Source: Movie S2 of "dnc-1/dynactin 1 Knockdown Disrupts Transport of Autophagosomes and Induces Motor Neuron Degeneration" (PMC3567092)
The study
Dynactin 1 is part of the dynein/dynactin complex, which drives retrograde transport along microtubules. The authors made worms in which its homolog, dnc-1, is knocked down by shRNA only in motor neurons (acr2 promoter), and study axonal transport, autophagosomes and the state of these neurons.

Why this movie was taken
It is the dnc-1 knockdown member of a pair; Movie S1 is the control worm. It is a live confocal time-lapse of ventral motor neurons in a whole worm, anaesthetised with levamisole on an agarose pad. Green is GFP expressed with the shRNA, filling the motor neurons and their neurites. Red is SNB-1::DsRed, a tagged synaptobrevin that marks synaptic vesicles; yellow is where red and green overlap. Single panel, 63x objective. The methods give 1 frame per second for in vivo imaging, but the file repeats frames and has no clock, so elapsed time is unsure. Worm age and left-right orientation are not stated. Scale bar 10 µm.

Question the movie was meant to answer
How do SNB-1 puncta behave over time in motor neuron axons of a dnc-1 knockdown worm: do any move, which way, and how far?

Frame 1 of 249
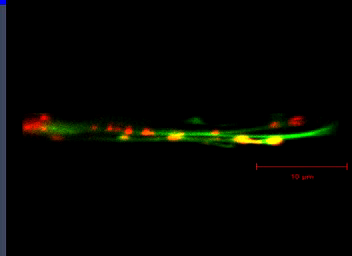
These are ventral motor neurons, and their thin processes run together as a bundle in which the GFP expressed with the dnc-1 shRNA fills several separable neurites. The acr2 promoter is known to be active in cholinergic motor neurons, which excite body-wall muscle through en passant synapses along the axon. In C. elegans axons generally, microtubules point plus-end outward: the kinesin UNC-104/KIF1A carries synaptic vesicle precursors away from the soma, and dynein, helped by dynactin, brings cargo back. Knocking down dnc-1 should weaken the return leg, and often outward transport too, since opposing motors depend on each other. SNB-1::DsRed lets us test whether vesicle cargo still moves.

At the start, SNB-1 is gathered in discrete clusters of unequal size. Most are about 1 µm or less across and two reach roughly 1.3–1.7 µm, while the two largest, about 2 µm long and 3.5 µm apart, are joined by a narrow bridge that contains SNB-1 but thins just before the accumulation nearer the diverging neurites. Strong GFP overlaps this pair, so the neurite is probably wider there, as at a presynaptic varicosity or a swelling packed with stalled cargo; axonal spheroids are known in this dnc-1 knockdown model (PMC6626054). One frame cannot separate these, nor show which clusters are mobile. With the cell bodies not identifiable, anterograde and retrograde cannot yet be assigned either.

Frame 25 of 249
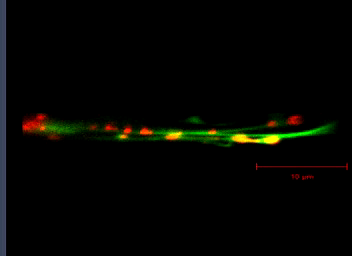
The SNB-1 clusters hold their places along the neurites, with no punctum visibly transported over this interval. The clusters shift by at most about 0.3 µm, and the GFP-filled neurites shift in the same direction, so most of this is slight movement of the worm's tissue rather than motors carrying cargo. The large pair stays about 3.5 µm apart, and the SNB-1-filled bridge between them neither breaks nor sends out a punctum.

In other C. elegans axons, vesicle precursors travel at roughly 1 µm/s, so a run lasting even a few seconds should have changed the spacing between puncta, though the true elapsed time here is uncertain. Stalled cargo after dnc-1 loss would look like this, but so would vesicles anchored at ordinary presynaptic sites, which stay put in healthy axons too. Small, dim carriers could also be missed beside such bright clusters. Immobility so far fits impaired transport without proving it.

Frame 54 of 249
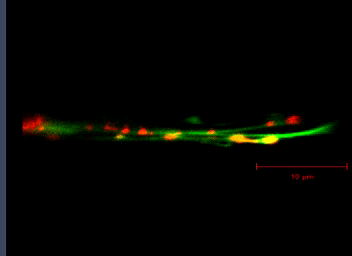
The SNB-1 clusters still show no transport run. Each keeps its neighbours and its order along the neurites, and the pair of large accumulations stays about 3.5 µm apart with its bridge intact. All the clusters drift the same way, by about 0.15 µm around the large pair and up to 0.4 µm among the smaller puncta toward the opposite end. This graded creep fits slight stretching or rotation of the worm's tissue better than motors, which would move individual puncta independently.

The one local change is in a small cluster midway along the row of puncta, where a faint tail now stands apart from the main body by a few tenths of a micrometre. The cluster probably contains two vesicle groups lying close together, and a small focus change could reveal them as easily as real separation. Short jostling without a directed run could reflect vesicles tethered at a synapse or cargo whose motors cannot sustain movement, so dnc-1 loss remains only one explanation.

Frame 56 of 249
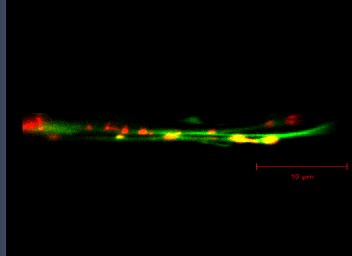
The SNB-1 clusters remain in place, with no transport run in this short step. The two large accumulations keep their spacing and bridge, and the small cluster midway along the row still has its faint tail at the same distance. That vesicle group is therefore not visibly travelling away from its neighbour.

What changes is signal strength, differently in different neurites. GFP overlap strengthens in the large pair and in several other clusters along the lower neurites, while the two SNB-1 clusters on the diverging upper neurite dim, the larger now looking like two lobes. Vesicles leaving that cluster should have appeared as a punctum alongside it, and none does. A slight tilt or depth shift of the worm, bringing some neurites into focus and others out, is the likelier cause. The lobes may be vesicle groups packed within one site, though noise in a dimming cluster could look similar.

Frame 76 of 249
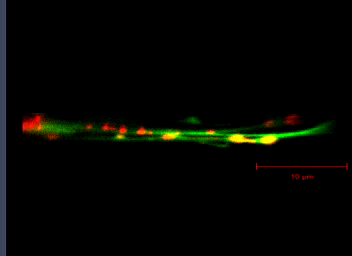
The motor neurons still show no SNB-1 transport run. Most clusters shift together by only about 0.2 µm along the lower neurites, and a GFP-filled side branch moves with them, so worm movement accounts for most of this displacement. The large pair keeps its spacing and SNB-1 bridge, and the faint tail stays beside its midway cluster. That persistence favours two vesicle groups held close together over a carrier departing.

The small GFP-overlapping cluster on the lower neurite is a partial exception: it barely shifts while the SNB-1 punctum just above it, on a neighbouring neurite, moves past by about 0.2–0.3 µm. It also dims gradually. Slight rotation of the worm could slide neurites at different depths past one another and take this site out of focus. Local jostling of vesicles is possible, but so small an offset is not directed transport. Dnc-1-dependent stalling and normal synaptic anchoring both remain possible.

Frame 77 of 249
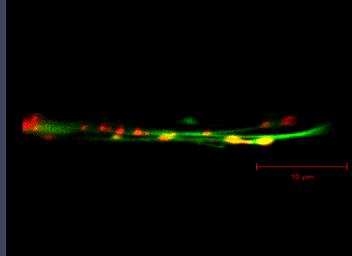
The whole nerve bundle has jumped abruptly, carrying its SNB-1 cargo with it. Nearly every cluster moves about 0.4 µm in the same direction along the bundle, and the GFP-filled side branch moves with them. Motors would not drive clusters in several neurites and the neurites themselves in one step, so the worm's body probably shifted, through residual muscle contraction or slippage on the pad. At 1 frame per second this step would approach motor speed, so cargo must be judged against its neurite.

Against that reference, the vesicles remain put: the large pair keeps its spacing and bridge, and the midway cluster keeps its tail. The small GFP-overlapping cluster that lagged earlier now travels with its neighbours, favouring tissue movement over vesicle jostling. The larger cluster on the diverging neurite again looks like one compact body, which weakens my earlier suggestion of separate vesicle groups there. The outermost dim punctum shifts perhaps 0.2 µm more than its neighbours, too little to call transport.

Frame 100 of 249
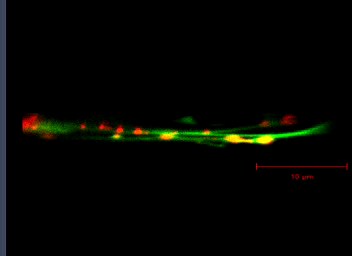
The neurites have settled after their jump, and SNB-1 cargo still makes no visible run along them. The clusters and the GFP-filled neurites creep together by about 0.1 µm, mostly sideways to the bundle, while the large pair stays about 3.4 µm apart. Motors pull along microtubules, so this sideways drift is worm movement.

The bridge between the large accumulations keeps its short GFP-rich, SNB-1-poor stretch just before the accumulation nearer the diverging neurites. No bright vesicle group visibly crosses that gap, although a dim carrier could pass undetected.

The midway cluster's tail remains a distinct small punctum, about 0.9–1 µm from the centre of the main body. It has neither travelled on toward the next cluster nor rejoined the main one, so it looks like a vesicle group held beside a larger one rather than a carrier setting out. The continued stillness fits stalled cargo after dnc-1 loss, but synaptic anchoring would produce it too; only the control worm can help separate them.

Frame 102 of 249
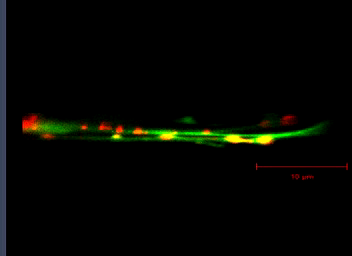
The SNB-1 clusters remain parked, with no visible transport run, and what changes is mainly which parts of the motor neurons are in focus. The outermost small punctum shifts only about 0.1 µm while its neighbours hardly move, a difference too small to separate from flicker or slight tissue motion.

Toward the broad, diffuse GFP-filled end, GFP and SNB-1 brighten together, while the smaller SNB-1 cluster and its thin neurite on the diverging branch dim. Such opposite changes across several neurites fit a small tilt of the worm. Synthesis of new protein would be far too slow, and vesicles crossing between these ends would have to pass the intervening clusters, where no traveller is seen.

The dim SNB-1 cluster below the broad GFP region is now sharper and lies in line with the lower neurite, so it probably belongs to that process. A neighbouring small cluster fills out at its side without releasing a punctum, so its vesicles probably remain grouped.

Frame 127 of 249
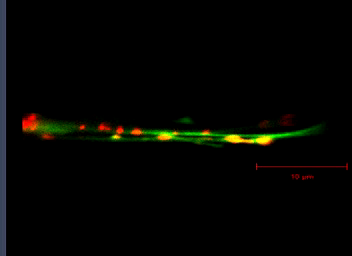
The motor neurons still show no SNB-1 run, but two small vesicle groups on the upper neurite shift locally. The punctum that had stood beside the midway cluster is drawn in over a few tenths of a micrometre and merges with it around frame 116. In the same period a small punctum beside the cluster that overlaps strong GFP comes clear of it, ending about 3.4 µm from the next cluster along, 0.2–0.3 µm closer than before. It is not an arriving carrier, since SNB-1 already formed a shoulder there, and it separates while the surrounding GFP is still strong. These two shifts are opposite in direction while their large neighbours stay put, so tissue drift alone does not explain them; vesicle jostling within a confined site is likelier, though small focus changes may contribute.

Elsewhere clusters keep their order, the large pair stays about 3.3–3.4 µm apart with its bridge, and most shifts are 0.2–0.3 µm or less, shared by the side branch and a separate GFP-filled patch, so worm movement probably explains them.

The larger cluster on the diverging neurite dims early and stays dim, with two lobes, while its neurite fades too. Defocus fits better than vesicle loss, since nothing leaves. The lobes' persistence revives the idea of two vesicle groups, though weak signal limits this. Even the small groups stay confined, by failed transport or by synaptic tethering.

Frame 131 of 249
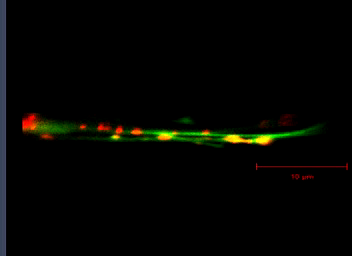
The motor neurons hold their SNB-1 cargo where it was: no punctum makes a directed run, and the clusters keep their order and spacing. The outermost small punctum moves only about 0.1 µm relative to its neighbours, which is within flicker and has already been seen without leading to travel. The large pair remains about 3.5 µm apart, and its bridge only flickers in brightness, with no vesicle group seen crossing it.

The small cluster nearest that outermost punctum keeps a bright main body with a dimmer lobe beside it, under 1 µm away. Neither part separates further, so these are probably vesicle groups held at one site rather than a carrier leaving. With the worm now nearly still, tissue movement is unlikely to be hiding a long run by a bright punctum, but this short interval adds little to choosing between dnc-1-related stalling and normal synaptic tethering.

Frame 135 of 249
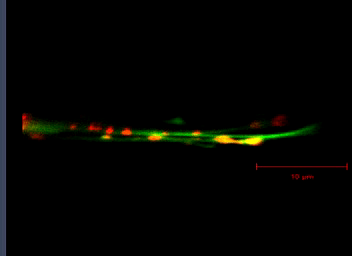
The whole nerve bundle slides about 1 µm along its length, toward the broad GFP-filled end, slowly at first and then mostly in one step. SNB-1 clusters on all the neurites, the side branch and the separate GFP patch move almost equally, so the worm probably shifted on its pad or twitched despite levamisole. Motors would have moved individual puncta relative to their neurite. Cluster spacing changes by no more than about 0.2 µm and the large pair keeps its bridge, so vesicles stay held even through this displacement. The SNB-1 mass at the broad end is carried partly out of the imaged field, which is not cargo loss.

On the diverging neurite, both SNB-1 clusters and the thin process brighten together, with no punctum arriving. This supports defocus rather than vesicle loss as the cause of their earlier dimming. The larger cluster is compact again, so my revived two-group reading of its lobes was probably wrong. Stalling and synaptic tethering remain unresolved.

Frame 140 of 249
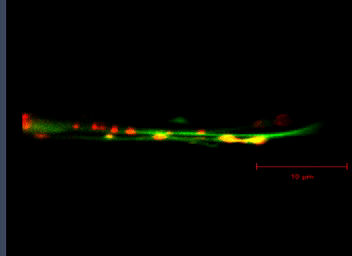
The nerve bundle slides partway back from its last displacement, carrying its SNB-1 clusters about 0.3–0.5 µm away from the broad GFP-filled end. Clusters on several neurites, the side branch and the separate GFP patch all move this way, so the worm's body is probably relaxing after a twitch or settling on its pad. The patch starts later than the clusters, suggesting that neighbouring tissue shears slightly as the body moves. Against their neurites, the vesicles still make no run: the large pair keeps its spacing and bridge.

As the bundle returns, both SNB-1 clusters on the diverging neurite dim while GFP overlap strengthens in the large pair, and no punctum passes between them. Dimming that reverses with body position further favours focus over vesicle loss. Beside the outermost punctum, the small cluster again shows two lobes under 1 µm apart, probably neighbouring vesicle groups rather than a departing carrier. Stalled transport and synaptic tethering still predict the same stillness.

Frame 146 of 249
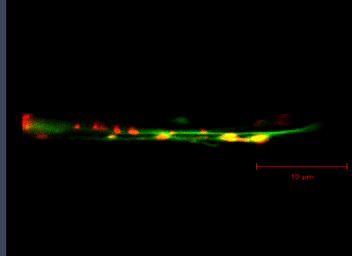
The nerve bundle keeps sliding back from the broad GFP-filled end, mostly in a late step, and the SNB-1 clusters move with it rather than travelling along it. Clusters midway along several neurites shift about 0.3–0.4 µm, but the large pair, the separate GFP patch and the outermost punctum shift only about 0.1–0.2 µm. Neighbouring clusters on different neurites move alike, so uneven stretch or slight rotation of the worm's tissue explains this grading better than motors.

The two large SNB-1 accumulations look rounder and more sharply separated, though still about 3.3 µm apart. GFP and SNB-1 both dip slightly in the bridge beside the accumulation nearer the diverging neurites. No vesicle group is seen entering or leaving, and one tethered group moving off would not lower cytosolic GFP with it, so a focus change probably shows the narrow neck between two swellings more clearly. The GFP-rich gap I described there may therefore depend partly on focus. Cargo remains held, by stalling or by synaptic tethering.

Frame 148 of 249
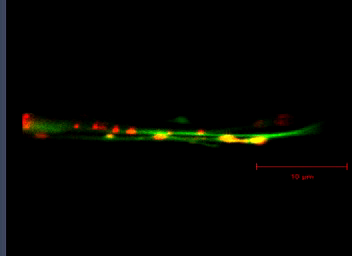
The nerve bundle shifts again, but its SNB-1 clusters are carried with it rather than running along their neurites. The midway clusters move about 0.3 µm toward the broad GFP-filled end, undoing much of their last displacement. The rest of the row and the large pair move only 0.1–0.2 µm, and the large pair also sinks sideways by up to 0.2 µm. A back-and-forth, graded movement with a sideways part fits the worm's tissue bending or rotating slightly; motors would move cargo along microtubules. The side branch and separate GFP patch barely move this time, so tissue shear must be uneven, and a little vesicle jostling cannot be excluded.

The large accumulations remain about 3.4 µm apart. GFP overlap returns in the bridge beside the accumulation nearer the diverging neurites, without a punctum crossing, which supports focus dependence there. The reversal weakens my reading of the last step as simple relaxation after a twitch. Cargo still looks held.

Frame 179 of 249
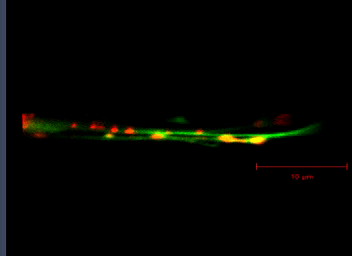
The motor neurons go through this longer interval without a visible SNB-1 run. The bundle creeps only about 0.1–0.3 µm toward the broad GFP-filled end, and the side branch and separate GFP patch move the same way, so worm drift carries the vesicles. The large pair stays about 3.3 µm apart with its bridge, and the two-lobed cluster beside the outermost punctum keeps both lobes.

The stretches of the lower neurite between its successive bright clusters, roughly 5 and 7 µm long, are informative because a bright carrier would stand out there, and none appears in either. The longer stretch is not empty: a faint SNB-1 streak with a slightly brighter outer end lies there, and it holds its place, so it is probably a sparse, held vesicle population. Sizeable vesicle groups are therefore probably not being exchanged between these sites, although dim or brief carriers could be missed. The SNB-1 mass at the broad end changes outline slightly, but it is cut by the field edge and releases no punctum. Lasting stillness fits dnc-1-related stalling, but tethered synaptic vesicles would also stay put.

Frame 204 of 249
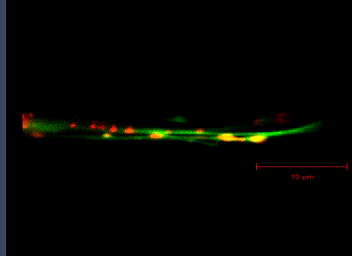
The motor neurons still show no directed SNB-1 run. Clusters near the broad GFP-filled end shift about 0.1–0.2 µm toward it, while the large pair and its nearest neighbours hardly move lengthwise. The whole bundle and the separate GFP patch also drift about 0.1 µm sideways. Slight stretching or tilting of the worm's tissue explains this better than motors.

Both SNB-1 clusters on the diverging neurite dim, the larger again breaking into lobes, while GFP overlap in the large pair stays strong. No punctum leaves, so defocus remains likelier than vesicle loss. The pair stays about 3.4 µm apart, and no vesicle group visibly crosses its bridge.

The faint SNB-1 streak in the lower neurite's longer gap persists without advancing, as a sparse, held vesicle population would and a passing carrier would not. Even so, stalled cargo and synaptic tethering cannot be separated here.

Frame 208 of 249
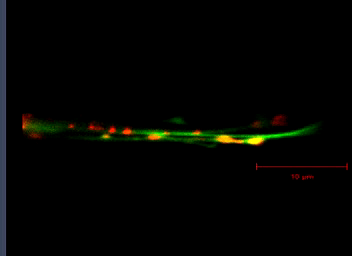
The nerve bundle slips again and carries its SNB-1 cargo with it. Clusters around the large pair move about 0.1–0.3 µm toward the broad GFP-filled end and about 0.2 µm sideways, with the side branch and separate GFP patch moving alike. Those near the broad end move similarly or slightly less. Motors could not displace neurites sideways together, so the worm probably shifted, with slight stretch or compression along its body. The faint SNB-1 streak on the lower neurite rides along too, which supports a held, sparse vesicle population.

On the diverging neurite, the larger SNB-1 cluster brightens and becomes compact again after the shift begins, while GFP weakens slightly in one member of the large pair and holds in the other. No punctum arrives or leaves, so refocusing explains this recovery better than vesicle delivery, and makes the earlier dimming unlikely to be cargo loss. The large pair keeps its spacing and bridge. Cargo stays anchored through the movement, by stalling or synaptic tethering.

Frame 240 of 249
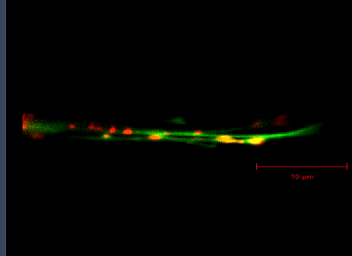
The motor neurons stay still, with no SNB-1 run in either direction. Most clusters, the side branch and the separate GFP patch creep together by about 0.1–0.2 µm away from the broad GFP-filled end, so the worm has probably settled slightly after its last slip. The large pair keeps its 3.5 µm spacing and bridge, and the faint streak on the lower neurite stays in place.

The larger SNB-1 cluster on the diverging neurite is the small exception: it dims and its centre shifts about 0.3 µm outward, while its smaller neighbour barely moves. No punctum separates from it, so uneven defocus probably changes which part of the cluster shows best, though slight vesicle jostling is possible.

If dnc-1 loss stopped only the dynein-driven return leg, outward carriers could still appear. Seeing neither fits a broader, two-way stall, but rare or dim carriers and tethered synaptic vesicles remain alternatives.

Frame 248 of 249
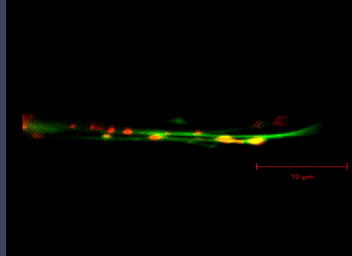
The motor neurons end the recording with their SNB-1 cargo where it was, and no punctum runs in either direction. The large pair keeps its spacing of about 3.4 µm and its bridge, the faint streak stays on the lower neurite, and the side branch and separate GFP patch hardly move. One midway cluster shifts about 0.1 µm relative to its neighbour at the very end, and the two-lobed cluster near the outermost punctum evens out in brightness; both changes are within flicker, and neither releases a carrier.

Across the movie, SNB-1 clusters moved substantially only when the neurites moved with them, so any bright-cluster displacement was the worm's; the exceptions are small vesicle groups that jostled by a few tenths of a micrometre. That confinement is what impaired motor transport after dnc-1 knockdown would produce. In the paired control movie, SNB-1 puncta run about 3–5 µm both ways along a motor neurite between clusters that stay put, so a two-way loss of runs is now better supported. It still needs tempering: the control shows that some clusters are stationary normally, dim carriers could be missed, and these are single worms imaged in different stretches of neurite. The file holds about 120 distinct images, about two minutes if the stated rate applies.

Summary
These ventral motor neurons depend on kinesin to carry synaptic vesicle precursors outward and on dynein/dynactin to return cargo, with dnc-1 knocked down here to weaken dynactin. Vesicles marked by SNB-1 sit in discrete clusters along GFP-filled neurites. From frame 1 to 248 these clusters keep their order, and the large pair stays 3.3–3.5 µm apart with its bridge. The bundle and its clusters drift about 2 µm toward the broad GFP-filled end, in creeps and slips (frames 77, 135 and 208) and partial returns (frames 140 and 146). Neurites, side branch and separate GFP patch move too, so the worm moved rather than its cargo. The outermost punctum gains about 0.4 µm on most others, which slight stretch could explain. The only local vesicle movements are short: a punctum beside a midway cluster separates to about 1 µm from its centre (by frame 50) and rejoins it (about frame 116), and another eases clear of its cluster by 0.2–0.3 µm. Clusters on the diverging neurite dim (frames 102–131), partly recover (135, 208) and dim between (140, 204) without releasing puncta. Focus probably explains these swings, with bleaching perhaps adding to their overall decline. The file holds about 120 distinct images, about two minutes if the stated 1 per second applies.

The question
No bright SNB-1 punctum travels in either direction. With worm movement removed, no punctum covers 1.5 µm or more; local changes are about 0.5 µm or less. Direction therefore has no answer, and distance is effectively zero within this limit. The same analysis of the control movie finds many excursions beyond 1.5 µm, including runs of about 3–5 µm both ways, at roughly 1 µm per distinct image, between clusters that stay put. That contrast supports loss of two-way vesicle motility in the knockdown worm, and the control's stationary clusters show that stillness of a cluster alone does not. Test spots about a third as bright as the control's moving puncta would mostly have been seen here, but dimmer ones would not. This is one worm of each kind, with a sparse neurite beside a cell body in the control and a crowded bundle here, so more worms, matched regions and calibrated timing are needed before assigning the stillness to dnc-1 loss.

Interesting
1. The two large accumulations overlap strong GFP and share a narrow SNB-1-containing bridge throughout. They could be neighbouring boutons, or swellings filled with stalled cargo like the axonal spheroids reported in this dnc-1 knockdown model (PMC6626054). I am sure they persist, but not which they are. Active-zone markers such as UNC-10, an autophagosome marker and electron microscopy, in knockdown and control worms, would distinguish these.

2. Several SNB-1 clusters on the upper and diverging neurites show little GFP overlap, yet are equally still. Their neurons may express less shRNA, which would weaken dnc-1 loss as the cause there; dense vesicles excluding GFP, or focus, could also explain it. My confidence is low. Single-neuron labelling with dnc-1 measurement in each cell would test this.

3. A faint SNB-1 streak persists between bright clusters on the lower neurite (frames 1–248), and its brighter end wanders by about 0.5 µm and back (roughly frames 75–133) without leaving. It may be sparse held vesicles, or membrane-inserted SNB-1 left after fusion. My confidence is good that it persists, moderate about the wander and low about its nature. Photobleaching it, plus a pH-sensitive SNB-1 reporter, would test exchange and surface location.

